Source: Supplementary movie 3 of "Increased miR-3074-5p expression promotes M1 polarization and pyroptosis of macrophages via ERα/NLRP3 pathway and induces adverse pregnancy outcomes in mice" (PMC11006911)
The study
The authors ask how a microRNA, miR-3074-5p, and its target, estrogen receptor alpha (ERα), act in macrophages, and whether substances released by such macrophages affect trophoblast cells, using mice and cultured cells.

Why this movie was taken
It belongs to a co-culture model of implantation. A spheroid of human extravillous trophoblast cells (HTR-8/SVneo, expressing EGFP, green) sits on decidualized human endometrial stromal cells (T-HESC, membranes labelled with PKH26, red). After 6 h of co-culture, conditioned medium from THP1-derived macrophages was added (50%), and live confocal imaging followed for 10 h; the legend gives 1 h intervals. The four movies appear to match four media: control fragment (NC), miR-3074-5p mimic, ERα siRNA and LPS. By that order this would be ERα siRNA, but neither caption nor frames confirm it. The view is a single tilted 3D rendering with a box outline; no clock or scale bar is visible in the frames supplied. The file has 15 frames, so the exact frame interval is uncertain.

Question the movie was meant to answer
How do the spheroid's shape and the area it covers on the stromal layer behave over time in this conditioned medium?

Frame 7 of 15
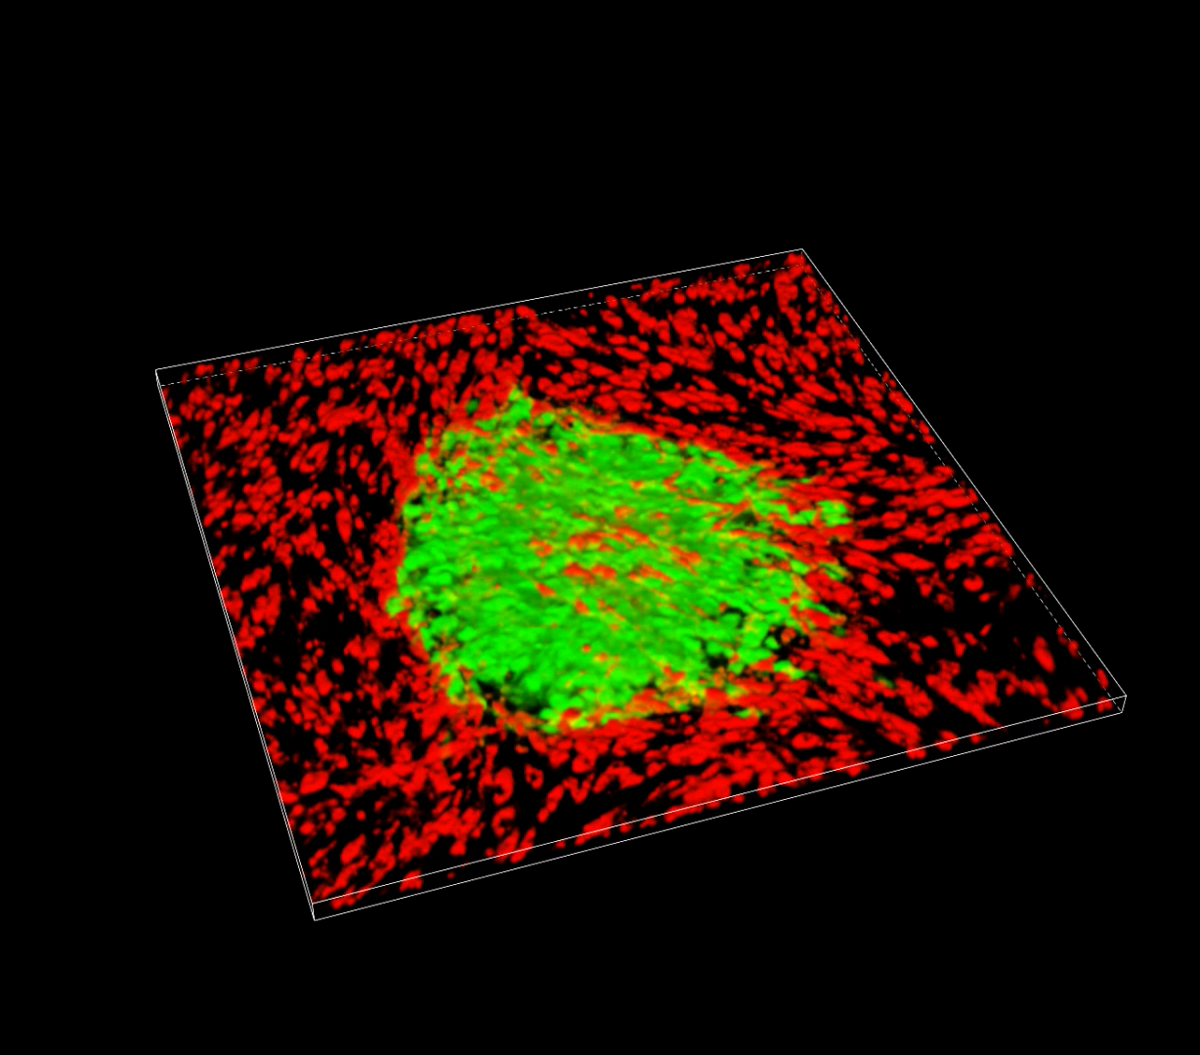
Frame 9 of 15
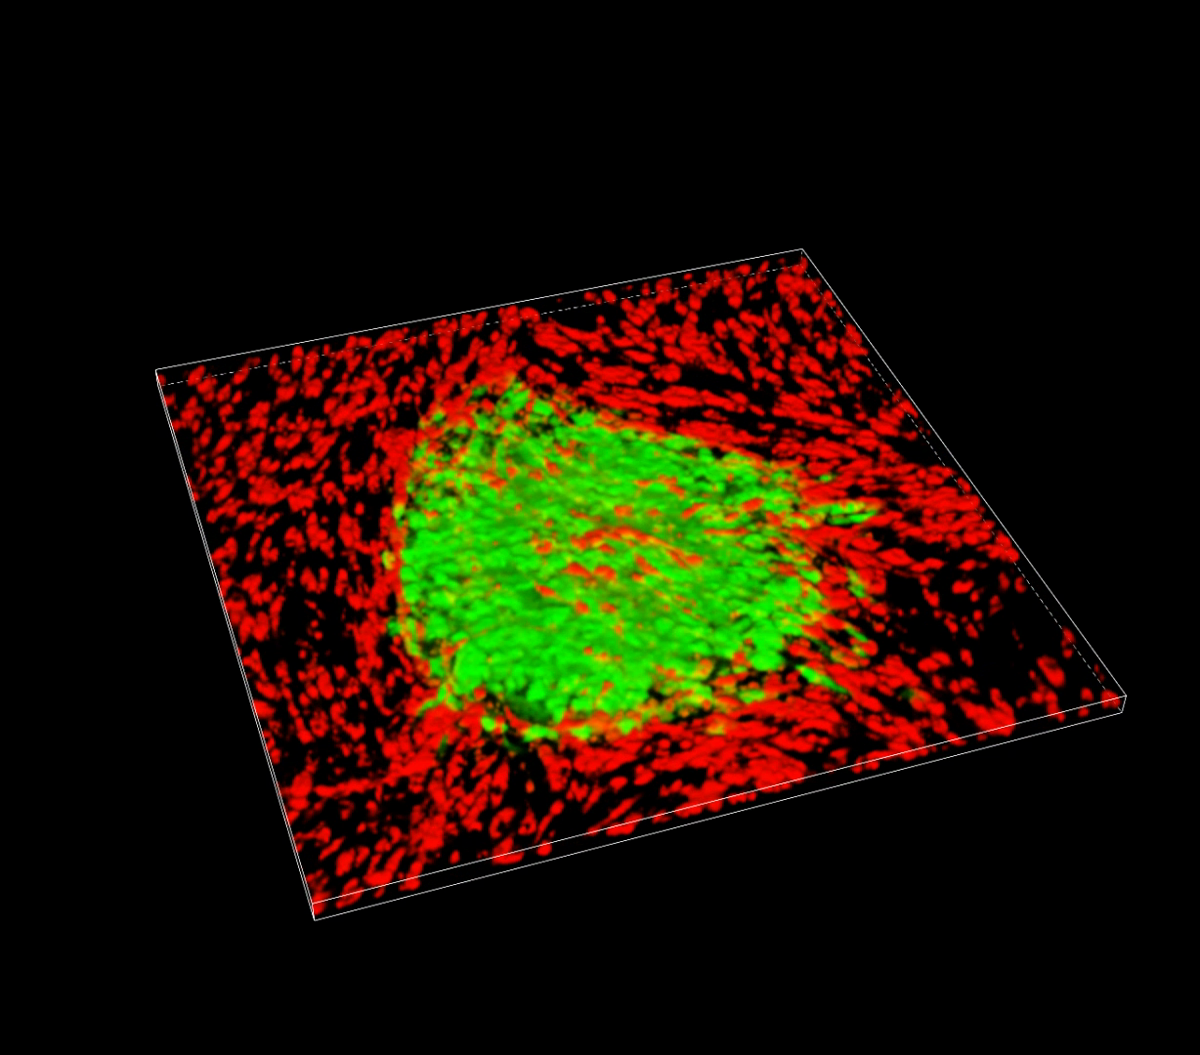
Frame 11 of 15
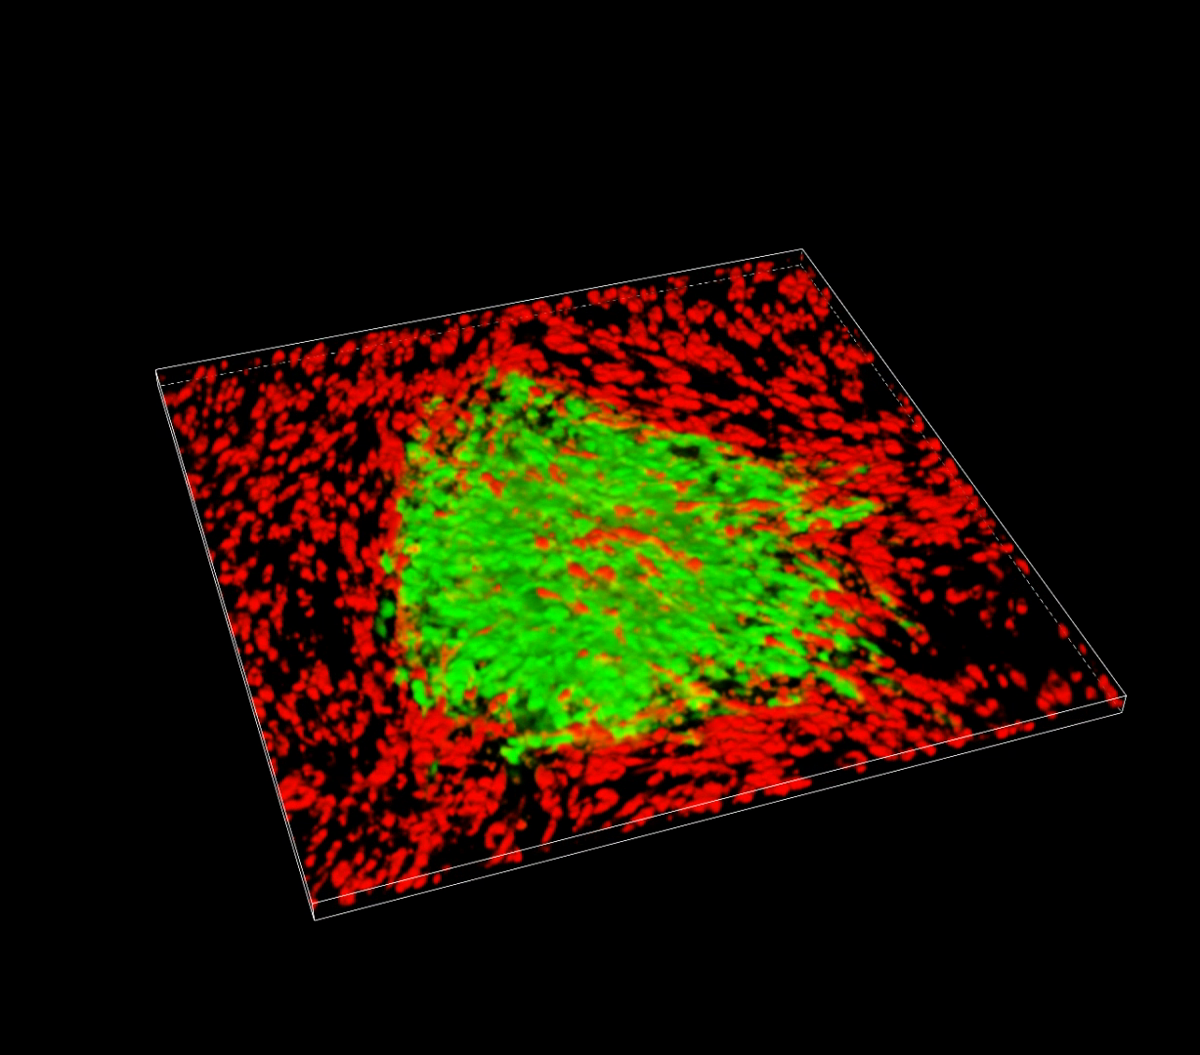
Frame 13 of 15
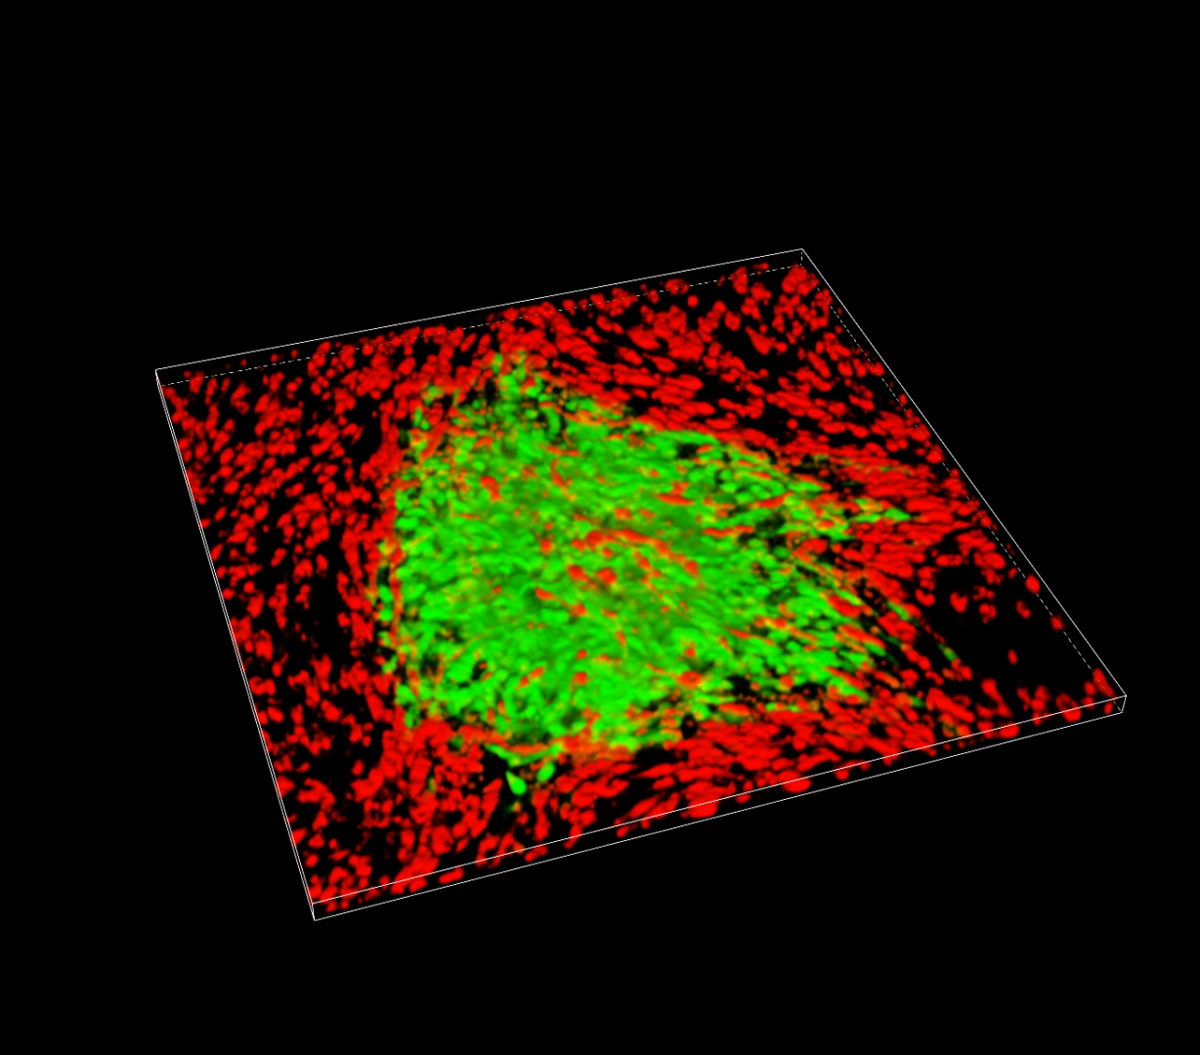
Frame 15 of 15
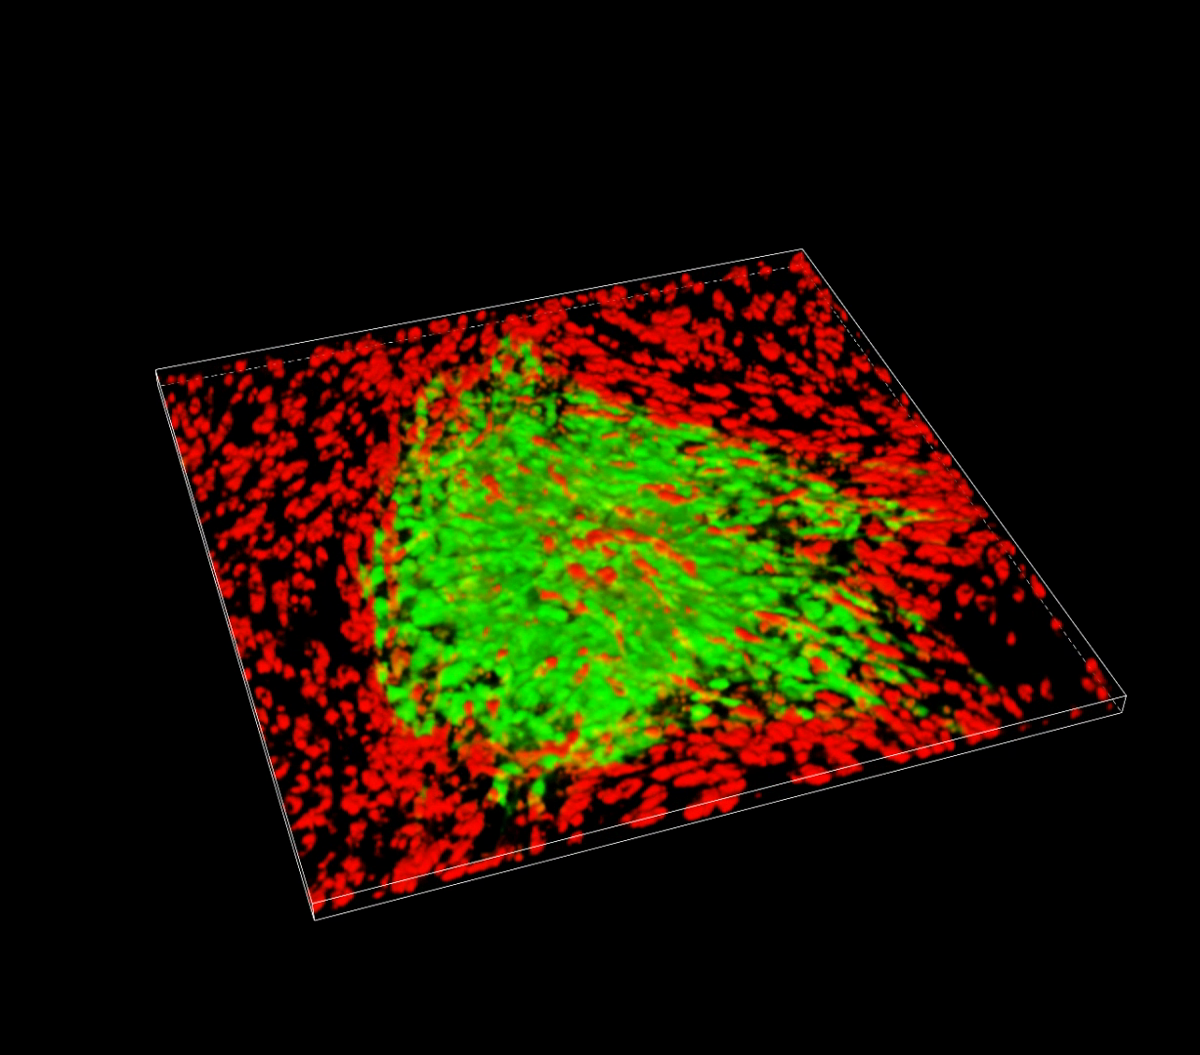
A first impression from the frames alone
Sheet becomes nearly triangular, with stroma parallel to its sides and splayed at its corners. Frames: a rounded sheet becomes angular. Stromal cells lie along the straighter borders but point more nearly outward near the corners, where loose trophoblasts emerge. Known: layers of elongated cells behave like nematic materials, and orientation defects can localise stress and cell flow. Inference: mismatched stromal orientation at the corners may act as exits, so the stromal orientation pattern would shape the invasion front. Tension between anchored corners could produce the same outline.

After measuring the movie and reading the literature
Maternal cell grain forecasts trophoblast sheet shape
A ball of placental cells spreading on a layer of uterine lining cells tended to advance furthest where the lining cells already pointed outward (same sign in 4 of 4 movies, clearly separable from the sheet's starting shape in only 2), while swirl-like faults in that cell grain did not forecast the corners.

The decisive tests, imaging the stroma before the spheroid lands or patterning its alignment, cannot be run on these movies, so cause is untested. What can be tested is whether stromal grain at the start of filming forecasts where the sheet goes.

Trophoblasts here do not spread as a disc. In the main movie the sheet doubles in area (x2.18) and becomes roughly triangular, a shape that survives flattening of the tilted view. It was already slightly angular in frame 1, and has a frayed side between two minor corners.

The stromal arrangement is real and early. In frames 1-3, stromal cells ahead of the later slow parts of the front lie along the border (order -0.23); those ahead of fast parts point outward (+0.21). The front moves 50 px where the grain is least outward and 96 px where most outward. The sign is the same in 4 of 4 movies (r=0.61, 0.82, 0.76, 0.42), while stroma from another movie predicts almost nothing (0.09), so the tilted rendering is not the source. Early stroma points outward at 9 of 12 late corners, against 5.5 expected (p=0.029), but at only 1 of 3 in movie 4.

Starting shape is the main confound. After removing initial radius, outline curvature and stromal density, the forecast stays strong in movies 2 and 3 (0.80, 0.64), moderate in 4 (0.43) and disappears in 1 (-0.05). Farther out, 80-180 px ahead, the values are 0.29, 0.79, 0.73 and 0.24 (movies 1-4). The joint test still passes (p=0.0011 and 0.0001), but two spheroids carry it.

The proposed mechanism divides in two. Stromal orientation shaping the front is partly supported. Defects acting as exits is not: early defects are few and lie no closer to later corners than in rotated controls in any movie. Six unfilmed hours, in which the spheroid could have pulled stroma into tracts, leave traction open, though early advance does not predict later re-alignment. Stromal drift is outward at high-order sectors in 3 of 4 movies, so shared flow may contribute. With one spheroid per movie, nothing can be said about treatment.

The paper measures area only. Its untilted Fig. 5B shows a near-triangular sheet with border-parallel stroma, unremarked, under miR-3074-5p medium; the supplements add nothing. Directional invasion on aligned stroma is known: the nanoridge assay uses HTR8 and decidual fibroblasts with imposed alignment, and a related paper says the ridges direct and speed invasion. What remains new is spontaneous grain forecasting a trophoblast outline: a new case of contact guidance, clear in two of four spheroids.

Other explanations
1. Orientation defects act as exits (first reader's mechanism): about 5%. In 0 of 4 movies do early defects lie closer to later corners than in rotated controls (M3 p=0.22-0.37; M1 0.45-0.86 where any exist; M2 0.19-0.94; M4 0.44-0.50). Late frames reach p about 0.05-0.10 in M3 and M4, uncorrected. Low power: 0-8 defects per test.
2. Spheroid traction aligned the stroma in the unfilmed first 6 h and the front then followed its own tracts, or tension between anchored corners: about 30%. For: early radius correlates with early S in 3 of 4 movies (0.85, 0.67, 0.53; M4 -0.38), and M1 loses its effect once shape is removed. Against: prediction 80-180 px ahead in M1-M3; early advance does not drive later S. Not excluded, and M1 favours it.
3. Shared outward stromal flow carries both cell types: about 15%, can coexist. Drift is outward where S is high and near zero where low in 3 of 4 movies (M1 4.17 vs -0.29, M3 2.43 vs 0.09, M4 3.36 vs 0.18 px/frame) but not M2 (0.43 vs 0.88), the movie with the strongest forecast. Patch matching on elongated cells is rough.
4. Stromal density gaps: about 5%. Density-advance r changes sign (0.48, -0.38, 0.46, -0.26).
5. Tilt or rendering artefact: under 5%. Swapped stroma fails; the untilted Fig. 5B shows a near-triangular sheet with border-parallel stroma.

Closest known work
Nearest: PMC9485834 (opened, passages): HTR8 trophoblasts invade decidual fibroblasts on nanoridges set orthogonal to the interface (ANSIA). Same: trophoblast line, decidual stroma, alignment along the invasion direction. Differs: alignment imposed by the substrate on both cell types, one direction, gene effects measured. Left as new: spontaneous stromal grain, mapped around a spheroid, forecasting direction-by-direction advance.
PMC9104173 (opened, passages): same assay, A375 cells and BJ fibroblasts; says the anisotropic texture makes fronts highly directional and accelerates invasion. Differs: no trophoblasts, imposed ridges.
PMC3549986 (opened, passages): endometrial stromal motility and trophoblast factors; cites stromal motility as mandatory for blastocyst invasion. Differs: no orientation map.
PMC12247727 (opened, one passage): nematic order and defects in gliomas. Differs: not stroma ahead of a spreading sheet.
Not opened, search opening only: PMC10372565 (fibroblasts on patterned defects); PMC8956187 (cells make their own guidance cues; the model for rival 2).

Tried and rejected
Defects as predictors of corners: 0 of 4 movies. Density as driver: sign inconsistent. Front re-aligning stroma during filming: no correlation. Near ring 4-44 px: weaker (0.47, 0.67, 0.72, 0.35; partial on radius -0.05 in M1). Removing initial radius alone: 0.26, 0.80, 0.72, 0.31; radius, curvature and density: -0.05, 0.80, 0.64, 0.43 near and 0.29, 0.79, 0.73, 0.24 far. Early S against final radius in M4: 0.10. Short-lag prediction: positive but noisy, M4 -0.19 to 0.51. Local-normal version agrees: M1 0.64-0.70, M2 0.67-0.74, M3 0.67-0.80, M4 0.29-0.54. The first mask caught box lines in M2 frame 15 and was replaced. Ten literature searches found no direct report.

